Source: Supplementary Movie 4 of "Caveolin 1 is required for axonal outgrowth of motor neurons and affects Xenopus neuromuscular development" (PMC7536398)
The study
The authors reduce Caveolin-1 (Cav1L), a structural protein of plasma membrane caveolae, in Xenopus laevis embryos using Morpholinos, and examine swimming, muscle and motor neurons.

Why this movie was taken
It belongs to the swimming tests. In these tests the escape response is triggered by touching the animals. Movies 4 and 5 are cited for embryos injected into both blastomeres at the two-cell stage, so both body sides are targeted; Movies 1 to 3 are cited for one-sided injection. A group of tadpoles lies in a dish, in a single colour view without fluorescence. The injection mix always included mGFP RNA as a lineage tracer, which is not displayed here. Unsure: which Morpholino was used (translation-blocking, splice-blocking or control), the dose and the exact stage (swimming in some experiments was scored at stage 38). Frame interval and scale are not given.

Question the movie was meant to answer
How do tadpoles injected on both sides move, spontaneously or when touched?

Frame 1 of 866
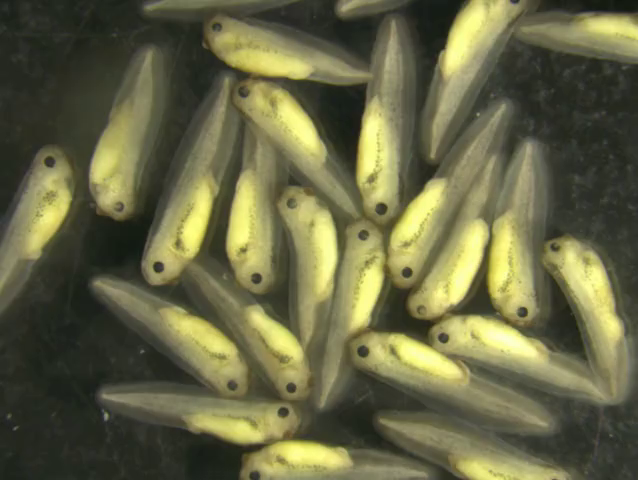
These Xenopus tadpoles are at an age when a simple escape circuit normally works, and the movie tests whether it does after injection into both body halves. Each animal has a pigmented eye, melanophores along the flank, a belly still packed with pale yolk that fuels development, and a tail of segmented muscle edged by a thin fin, consistent with roughly stage 38. In normal tadpoles of this age, touch excites sensory endings in the skin, including those of Rohon-Beard neurons. Spinal interneurons then drive motor neurons on the left and right alternately, and acetylcholine released at the neuromuscular junctions makes the myotomes contract, sending bends down the tail. If Caveolin-1 has been reduced here, a weak response could arise in the muscle, the motor axons or their junctions, and behaviour alone would not separate these.

For now the tadpoles appear to be at rest: they lie on their sides with sharp outlines and mostly straight tails, as healthy tadpoles of this age also do between swims, so stillness is not yet evidence of paralysis. A few have curved trunks, and one near the centre has a notably pale eye, suggesting uneven development, possibly from the injection.

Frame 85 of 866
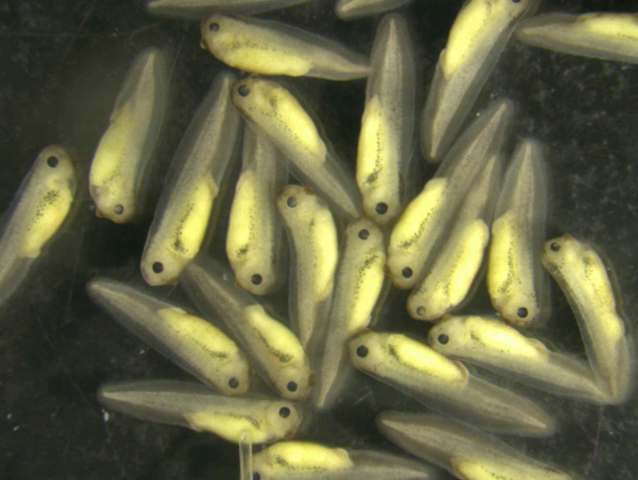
The tadpoles' swimming circuit stays silent as the touch test begins: a fine glass probe enters, passes near one animal's tail and ends at its belly, beside the head of the neighbour below, yet no body bends and nobody swims away. Flank skin is normally served by Rohon-Beard endings and head skin by the trigeminal nerve, and in normal tadpoles a weak trunk-skin stimulus starts swimming after roughly a tenth of a second (PMC6292811).

The lack of response does not yet show a defect, because this view cannot tell whether the tip is pressing on skin or sitting above it. If it does touch, the block could lie in sensation, the spinal circuit, the motor axons and their junctions, or the muscle.

Untouched tadpoles make no spontaneous swims either, but some are not quite still. Even before the glass appears, animals at the edge of the group creep smoothly with unbent bodies, two of them head-first in different directions and a third with its head turning toward its belly side, each by 1 to 2% of a body length over this run. One water current would not move them differently. Tadpoles slightly younger than these glide over the dish on their multiciliated skin cells (PMC6168554), so beating cilia are the likeliest motor.

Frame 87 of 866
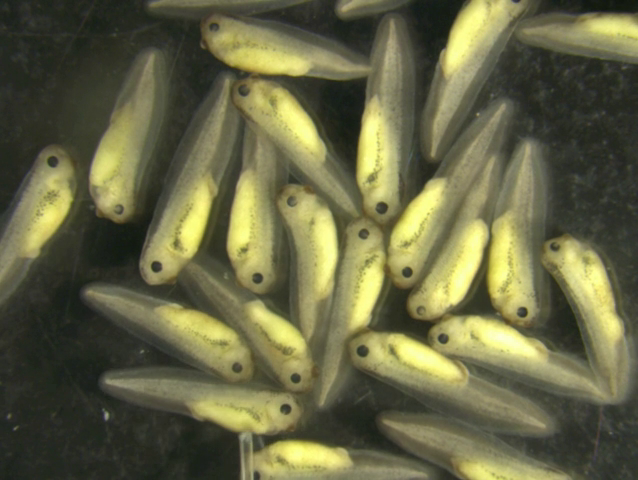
The touched tadpole is displaced without visibly contracting its swimming muscle: its belly shifts away from the probe tip and its tail swings a little further than its head, yet the trunk stays nearly straight, as a rigid body turning by only two or three degrees would. The tip itself stays in place while this happens, so the rounded belly probably slips out from beneath the glass. The two tadpoles alongside also pivot as almost rigid bodies, the nearer one's head moving away while its tail tip swings the opposite way, and they were probably pushed by the first or by the water. Swimming would instead need myotomes on one side to shorten, bending the body before a bend from the other side follows; a very small contraction cannot be excluded.

A slip of this kind makes real contact more likely than it seemed earlier, so skin sensory endings have probably now been stimulated. Animals farther away do no more than creep. Two frames may be shorter than the reflex delay, since the frame interval is unknown, so the missing bend does not yet demonstrate a failed escape.

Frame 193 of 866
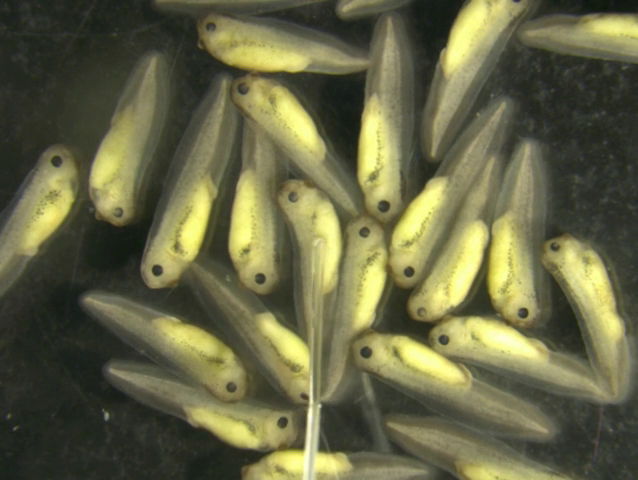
The tadpoles still launch no escape as the probe works through several neighbours, passing over bellies, a flank and a head. Three animals lying side by side shift and pivot by a fraction of a body length, the lowest ending with its trunk tilted but still straight, as bodies pushed passively would. Normal swimming at this age usually carries a tadpole several body lengths, yet every animal keeps its place in the cluster. This run is probably much longer than a reflex delay, so the earlier timing caveat weakens and a real lack of sustained swimming becomes likely. A brief twitch could still have gone unseen.

Contact is probable where a belly moves under the tip, though some passes may be above the skin. Since several animals with well-formed tails fail alike, a shared block in sensation, motor output or muscle is more likely than individual deformity. Caveolin-1 loss would fit, but anaesthesia or slow development could look similar.

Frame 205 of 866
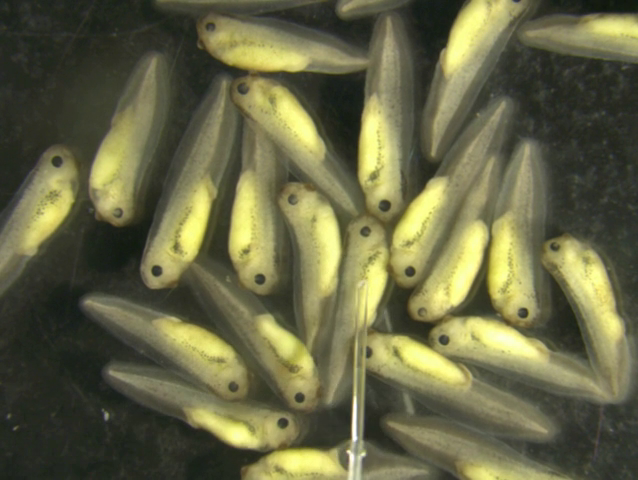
The curved tadpole now under the glass stays quiet even after the probe leaves it, which makes simple pinning by the glass a poor explanation for its failure to swim. The tip slides back along its belly, then blurs as it is probably lifted, and the animal's trunk keeps the same gentle curve with no bend toward either side. In normal tadpoles of this age, the spinal circuit can keep swimming going for seconds after a brief touch, so the response need not end when the stimulus does.

The probe then comes down over the neighbour's belly and flank. That animal also stays straight and in place, but its contact is uncertain and too recent to judge. A head lying beneath the shaft shifts only slightly, more like a passive nudge than muscle contraction.

One alternative is that pressure on the head or cement gland, known to stop swimming through inhibitory hindbrain neurons, contributes in this crowded group, though it would hardly explain the belly-touched animal.

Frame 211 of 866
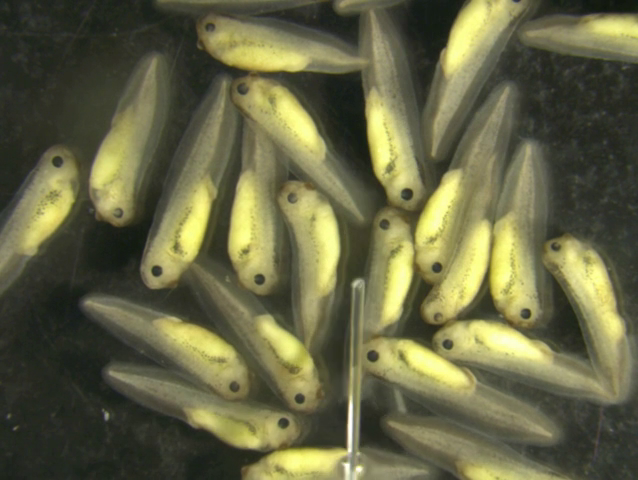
The central tadpole now moves abruptly, the best candidate so far for a muscle response, though it does not become swimming. With the probe on its flank the animal stays still. Then its trunk swings belly-first away from the glass, blurred while the head stays fairly sharp and the tail lags. The tip shifts the opposite way and afterwards barely follows while the body keeps moving, so a simple sideways push fits poorly. A brief one-sided myotome contraction, driven by touch-evoked motor neuron firing, is possible. The glass slipping off the rounded flank and wedging the body aside could look the same.

No opposite bend is clearly seen, and the animal stops against its neighbours after a fraction of a body length, so any motor output has not produced the rhythmic alternation that carries a tadpole away. The adjoining tadpoles pivot and slide as the body crowds them, probably passively. Contact with this animal, previously uncertain, now looks likely; distant animals remain still.

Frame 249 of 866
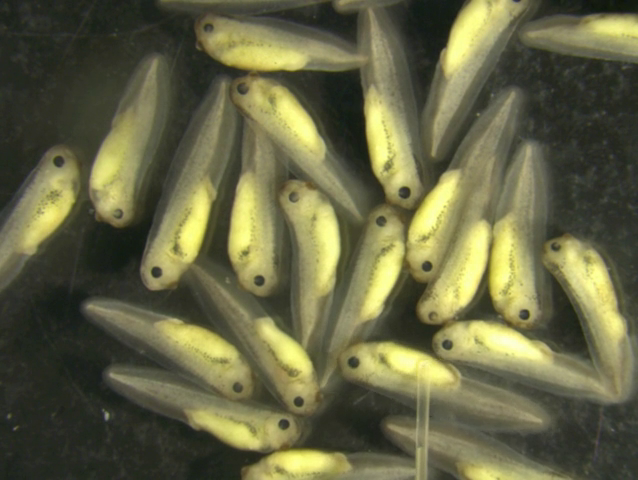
The next tadpole tested also fails to launch swimming, although its skin is very probably being pressed. The probe lifts, crosses behind its head and settles on the rear of its yolk-filled belly. The animal then slides slowly head-first together with the glass. Trunk and tail travel as one nearly straight piece, without the alternating bends that myotome contraction would produce, so it is most likely being dragged. Flank touch normally evokes swimming within a fraction of a second, so silence through this sustained contact strengthens the case for a failed escape, still without saying whether sensation, circuit, junction or muscle is at fault.

The central animal, the earlier candidate for a twitch, swings its rear trunk and tail back toward the space the probe left, then creeps a little as its neighbour slides by, staying straight. That return fits a body wedged aside and released, making the twitch reading less convincing, though relaxation after a contraction remains possible. Distant tadpoles stay still.

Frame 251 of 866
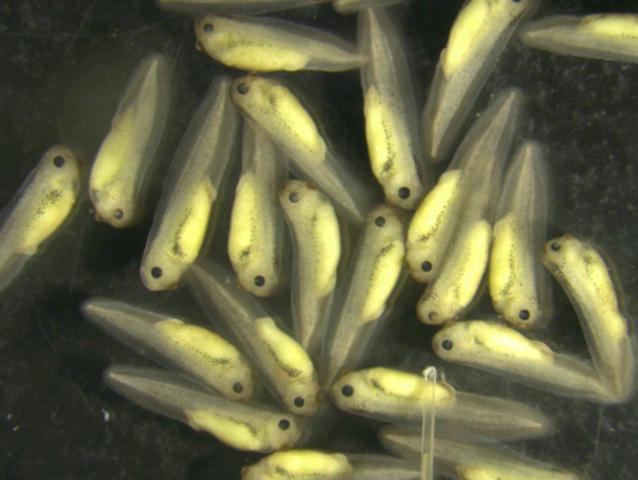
The touched tadpole pivots abruptly about its tail without starting to swim. Its head and trunk shift toward its back while the tail tip hardly moves. The belly outruns the glass, leaving the tip just past its lower edge, so dragging no longer explains the motion. A rounded, yolk-filled belly slipping from beneath the glass is the likeliest cause; a brief myotome twitch could add to it. The nearby tail below also shifts slightly, probably pushed aside, while distant animals stay put.

One correction: these animals lie on their sides, so left-right myotome contraction would bend them mainly toward or away from the viewer, and the straight profiles stressed earlier are weaker evidence against contraction than I implied. Here the visible head-to-tail length barely changes, so no strong bend is apparent in these frames, though a brief one between them could be missed. The firmer evidence is that repeated contact has not propelled any animal out of the group.

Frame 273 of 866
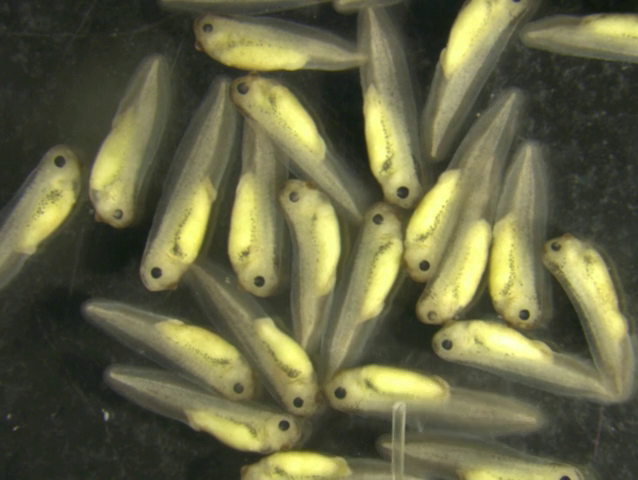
The touched tadpole still starts no swimming, even when stimulation moves from its belly to its back, over the trunk muscle. While the glass strokes the belly and flank, the body first shifts a little toward its belly side and head-first, roughly following the tip, as a dragged object would. It then swings toward its back by about a tenth of its length over a few frames, although the tip hardly moves and ends up just beyond the belly's edge again. This near copy of the previous pivot, with the body equally straight, favours a rounded belly slipping from under the glass over a twitch of the myotomes. Once the probe lifts, the animal stays put, with no swim outlasting the stimulus.

The tip then comes down at the back edge and pushes, and the trunk moves away belly-first. More yolk becomes visible, the flank pigment is less distinct and the tail loses sharpness, so the body has probably rolled about its long axis. The tail tip barely moves, and no succession of bends appears, favouring rolling over myotome contraction, although a small bend toward the viewer could also blur the tail.

Trunk skin normally carries Rohon-Beard endings, so silence at several sites makes one insensitive patch a less likely explanation. It does not separate sensory, circuit, junction and muscle faults. The animals farther away make no swims.

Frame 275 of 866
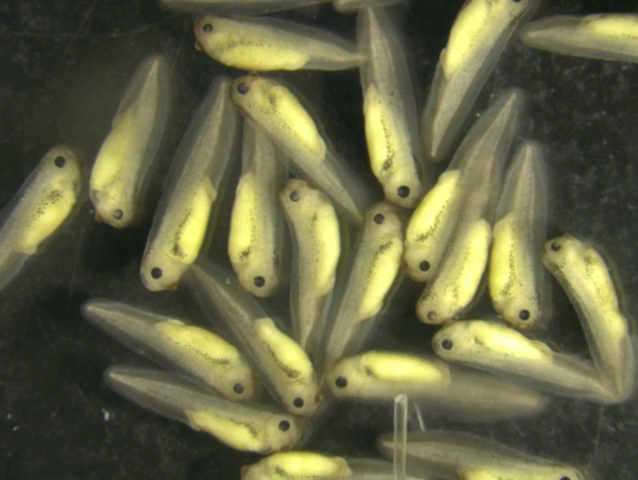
The touched tadpole's rear trunk and tail probably leave the plane of focus as the glass pushes its back, making this a better place to look for muscle activity than the earlier sideways shifts. Head and eye stay fairly sharp while blur grows from the rear of the belly to the tail tip, although the whole body moves belly-first by a similar small amount; sideways motion alone should blur the head too.

In an animal lying on its side, myotomes shortening on one flank would curl the tail this way. However, the glass advances along with the trunk, and a stiff body levered by the tip would tilt similarly. The head-to-tail length hardly changes, arguing against a strong coil, so passive tilting, added to the roll suggested earlier, remains likelier. A weak contraction stays possible, and an opposite bend would support swimming.

The tadpole beside its head shifts only slightly, probably nudged; the others stay still.

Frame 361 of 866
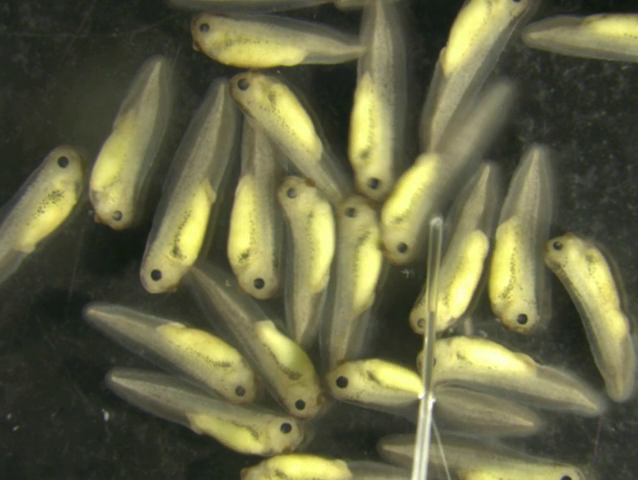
The escape system still yields no swim as the glass reaches three more tadpoles, widening the failure beyond those tested earlier. The tadpole pushed on its back lets its tail return to focus once the glass leaves, with no visible opposite bend or swimming afterwards, so passive tilting now fits better than contraction. Its neighbour, with the glass on its belly, slides slightly head-first with its shape unchanged, as if dragged.

The pale-eyed tadpole is then reached over its belly. It shifts by less than a tenth of its length, once abruptly, and makes no swim. Its failure matches that of dark-eyed siblings, so the eye defect does not mark out a separate motor problem.

Now the glass has rested on the back edge of the next animal, and that body has suddenly moved belly-first off the nearly still tip, its tail blurred while its head stays fairly sharp. Slipping out from under the glass, with the tail tipping up as the body rolls, is likely. A myotome contraction curling the tail toward the viewer is a real alternative: in another movie of this study, similar tadpoles touched with a glass rod show such a blurred tail just before they coil and swim off. The animals beyond it shift too, probably crowded aside, while distant ones make no swims.

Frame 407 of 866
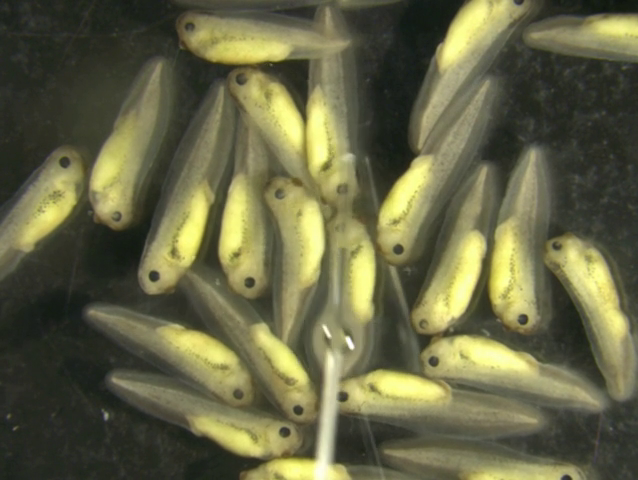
The escape system stays silent in two more tadpoles, now with the glass over their heads and flanks, and the last possible contraction does not develop into swimming. The tadpole with the blurred tail has it back in focus almost at once, before the glass passes over its foreparts, and no opposite bend or swim is seen afterwards. A tail that tips up as the body slips off the glass and then drops back explains this well, although so brief a blur could also be a single twitch that failed to become rhythmic.

The glass then lies across the two tadpoles that meet head to head. The farther one first swings its tail toward its belly side while its head hardly moves, and then its whole body slides the same way. This is gradual and the trunk stays straight, so it is being displaced rather than swimming; the neighbour at its tail moves along with it.

Trigeminal endings normally let head touch start swimming too, so failure here would widen the deficit beyond trunk skin. Contact is uncertain, however, because the tip is often blurred and probably raised, and head pressure can also inhibit swimming.

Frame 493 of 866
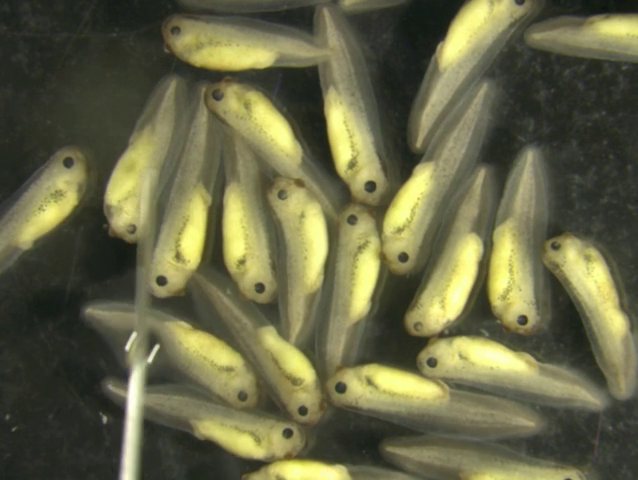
The escape system still produces no swim as the test moves to other tadpoles, including the outer one beyond the gently curved animal. Of the two that met head to head, the farther swings back toward its back side by about a seventh of its length once the glass leaves, more and more slowly. A recoil of displaced bodies fits this; a delayed swim would bend and carry it forward.

The shaft next crosses the curved tadpole's head, but the tip rests on the outer tadpole's belly, and that animal moves slightly head-first with the glass, as if dragged. Head touch in the curved animal is therefore not established.

When the tip later reaches the curved tadpole's rear belly, the body shoots head-first by about an eighth of its length within a few frames and turns a little, while the tip moves slightly the other way. Dragging does not explain this. A rounded belly squeezed out from beneath the glass does, and no tail beat or further travel follows, though a weak twitch toward or away from the viewer cannot be excluded. The nearby bellies looked briefly notched because the water surface bends light around the glass.

The tadpole at the cluster's edge finally moves head-first and toward its back as the tip reaches its flank, probably pulled, and its neighbours only shift.

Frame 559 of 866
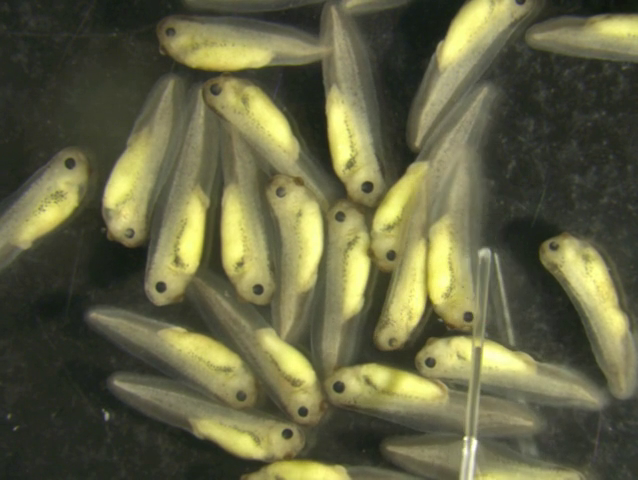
The escape system still fails to produce a swim, both in a second pass over the pale-eyed tadpole and in a first direct test of its belly-side neighbour. The animal left at the cluster's edge stays there with no delayed swimming. The tip crosses the pale-eyed tadpole's belly with little movement, then reaches the neighbour's head and back. Its body shifts belly-first along with the advancing glass until the two yolk-filled bellies meet.

After the tip passes over the flank, renewed pushing from the back drives the neighbour further the same way. The pale-eyed tadpole yields with it, showing a narrower strip of yolk, so it has probably rolled, and its rear now overlaps the next animal. Motion in a chain away from the glass fits load passed between relaxed bodies. The neighbour's tail is now blurred, most likely tilted by crowding, though a weak myotome curl toward the viewer remains possible.

Repeat testing of the pale-eyed tadpole makes one missed stimulus an unlikely explanation. In the neighbour, trigeminal endings in the head skin and Rohon-Beard endings in the trunk have probably both been stimulated, so a shared fault further along, in the spinal circuit, motor output or muscle, gains weight without being located.

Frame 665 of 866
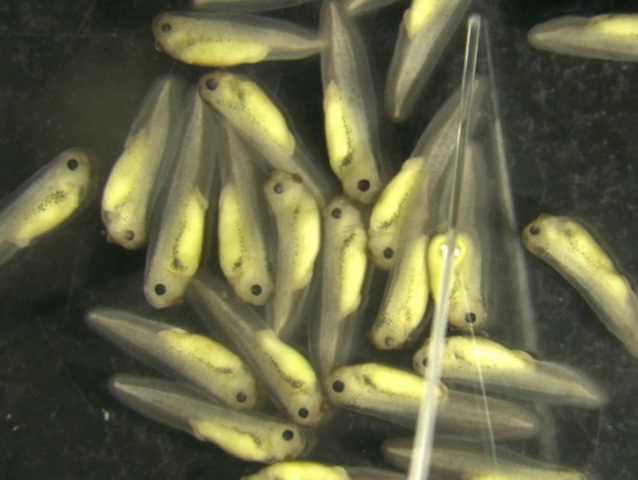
The escape system also fails in a tadpole lying clear of the group, which weakens crowding as an explanation. With the glass at its back and then over its flank, this curved animal pivots suddenly, its tail swinging well toward its belly side while its head moves much less. The tip stays in place during the jump, so the flank probably slips off the glass; part of the tail leaves the view, and a brief contraction is not excluded. The visible trunk keeps its gentle curve. As the tip moves onto its rear trunk and belly, the body slides head-first by about an eighth of its length, then settles part of the way back as the glass moves on past its head. Swimming should give an opposite bend and travel that goes on after the touch, and neither appears. With open water around it, neither neighbours nor sustained pressure on its head readily accounts for the missing swim.

The glass then reaches the next animal from its back, and that body shifts belly-first and slightly head-first by a fraction of its length, probably pushed; its head is now out of view. The ringed belly beneath the shaft is bent light at the water surface, not a contraction. Other tadpoles make no swims.

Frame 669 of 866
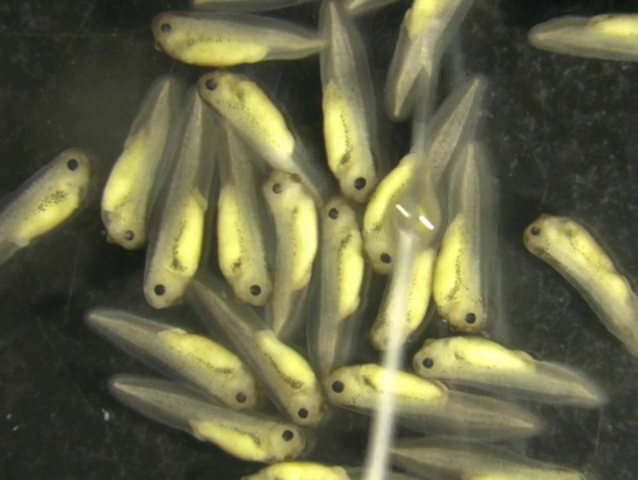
The escape system still produces no swim as the glass sweeps back over the rear trunk of the animal it had just pushed from behind. That tadpole's tail hardly moves and its visible outline keeps its shape. The tip is blurred here and probably being raised, so contact is uncertain. The push came only moments earlier, but in normal tadpoles swimming could already have started or could outlast the touch, and neither a first bend nor a delayed swim appears.

Small shifts occur in the tadpoles beside the moving shaft, the nearest moving most, with straight bodies and all in the same direction as the glass. Water movement or light contact explains this better than several animals contracting their myotomes together.

The pale-eyed tadpole's belly-side neighbour is now uncovered, its yolk-filled belly smooth and its tail straight, which confirms that the ringed outline was bent light and argues against a sustained contraction. More distant animals stay quiet.

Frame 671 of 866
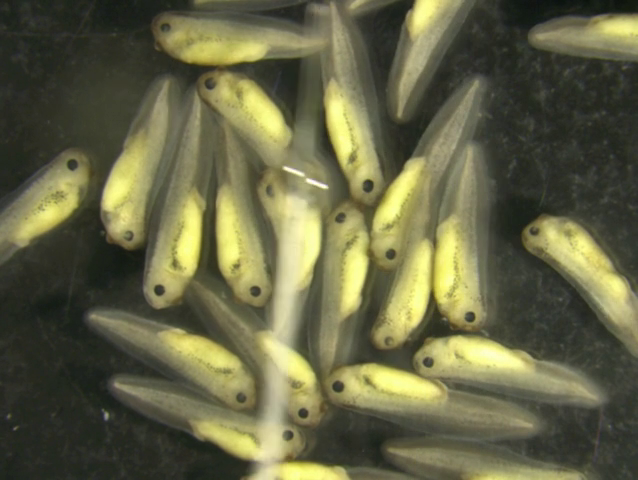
The escape system still produces no swim as the glass leaves the pale-eyed tadpole and its neighbours, and the small movements here look like passive settling. The glass moves quickly toward the tadpoles in the middle of the group. The three dark-eyed animals nearest the gap it leaves shift the opposite way, by less than a head's width. One swings its head while its tail tip stays almost fixed, and all keep their outlines. Several separate spinal circuits are unlikely to fire one matching movement together, so returning water or release from a pull at the surface is the likelier cause. A weak myotome bend toward the viewer could still be missed.

The uncovered pale-eyed tadpole lies straight and in place, with melanophores along its flank, so its pigment loss seems restricted to the eye. The glass now lies over another tadpole's head and trunk, but its blurred tip makes contact uncertain, and two frames may be too short to judge a reflex.

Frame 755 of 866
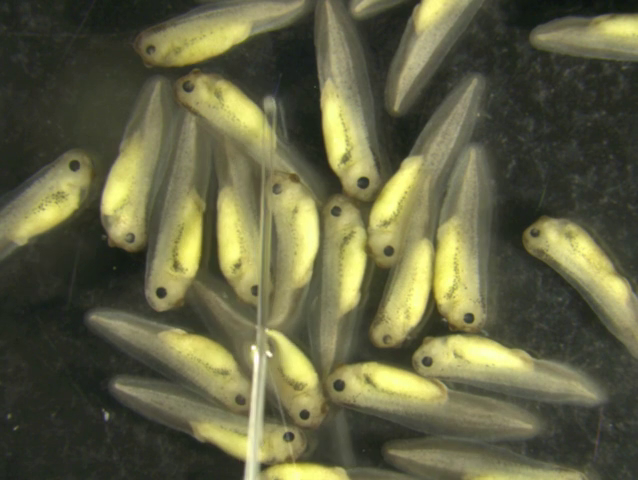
The escape system still produces no swim as the glass returns to the outer tadpole beyond the curved animal, whose belly it had already touched. That tadpole pivots early, head toward its belly side and tail toward its back, then slides slightly head-first while the tip passes along its head and belly. It stops without alternating bends once the glass leaves, so pushing and dragging explain this better than rhythmic myotome contraction.

The curved tadpole deserves closer attention. With the tip over its trunk it first holds its place, then late on it slips mostly head-first by about a tenth of its length while the tip shifts the other way, much as it did in its earlier test. Simple dragging does not fit; its belly probably slid from under the glass, though a weak twitch toward or away from the viewer could contribute. Its motor response cannot yet be judged after so recent a move.

The tadpole previously beneath the blurred tip settles with only a small shift and no delayed swim, easing the earlier timing caveat. The tail apparently bent beside the glass is distorted by the water surface, not evidence of contraction.

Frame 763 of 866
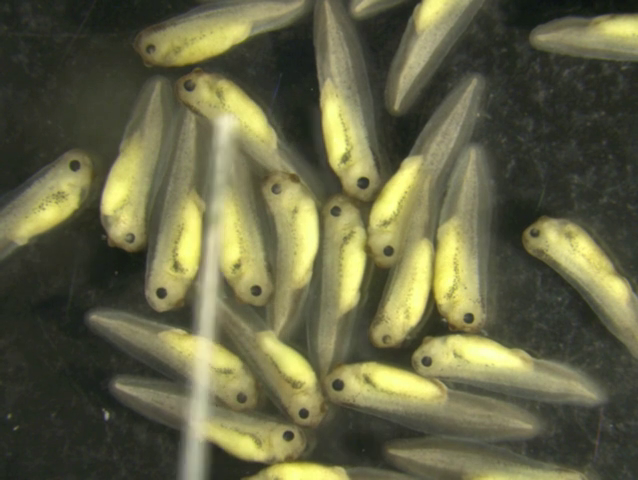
The curved tadpole's motor system stays quiet as the glass withdraws, so its small slip a moment ago did not lead into swimming. Its head and trunk hold their place and gentle curve, with no opposite bend, which makes a belly sliding from under the glass the likelier cause of that slip. A single weak twitch that died out remains possible, and eight frames are too few to exclude a late response.

Its neighbours also stay put. Bellies and tails that looked pinched or swollen beside the glass regain smooth outlines once it rises from the water, which confirms bent light rather than contraction and relaxation of myotomes. Release from the glass, like touch, triggers no visible swim in this group, but the silence still does not locate the fault among sensation, spinal circuit, junction and muscle.

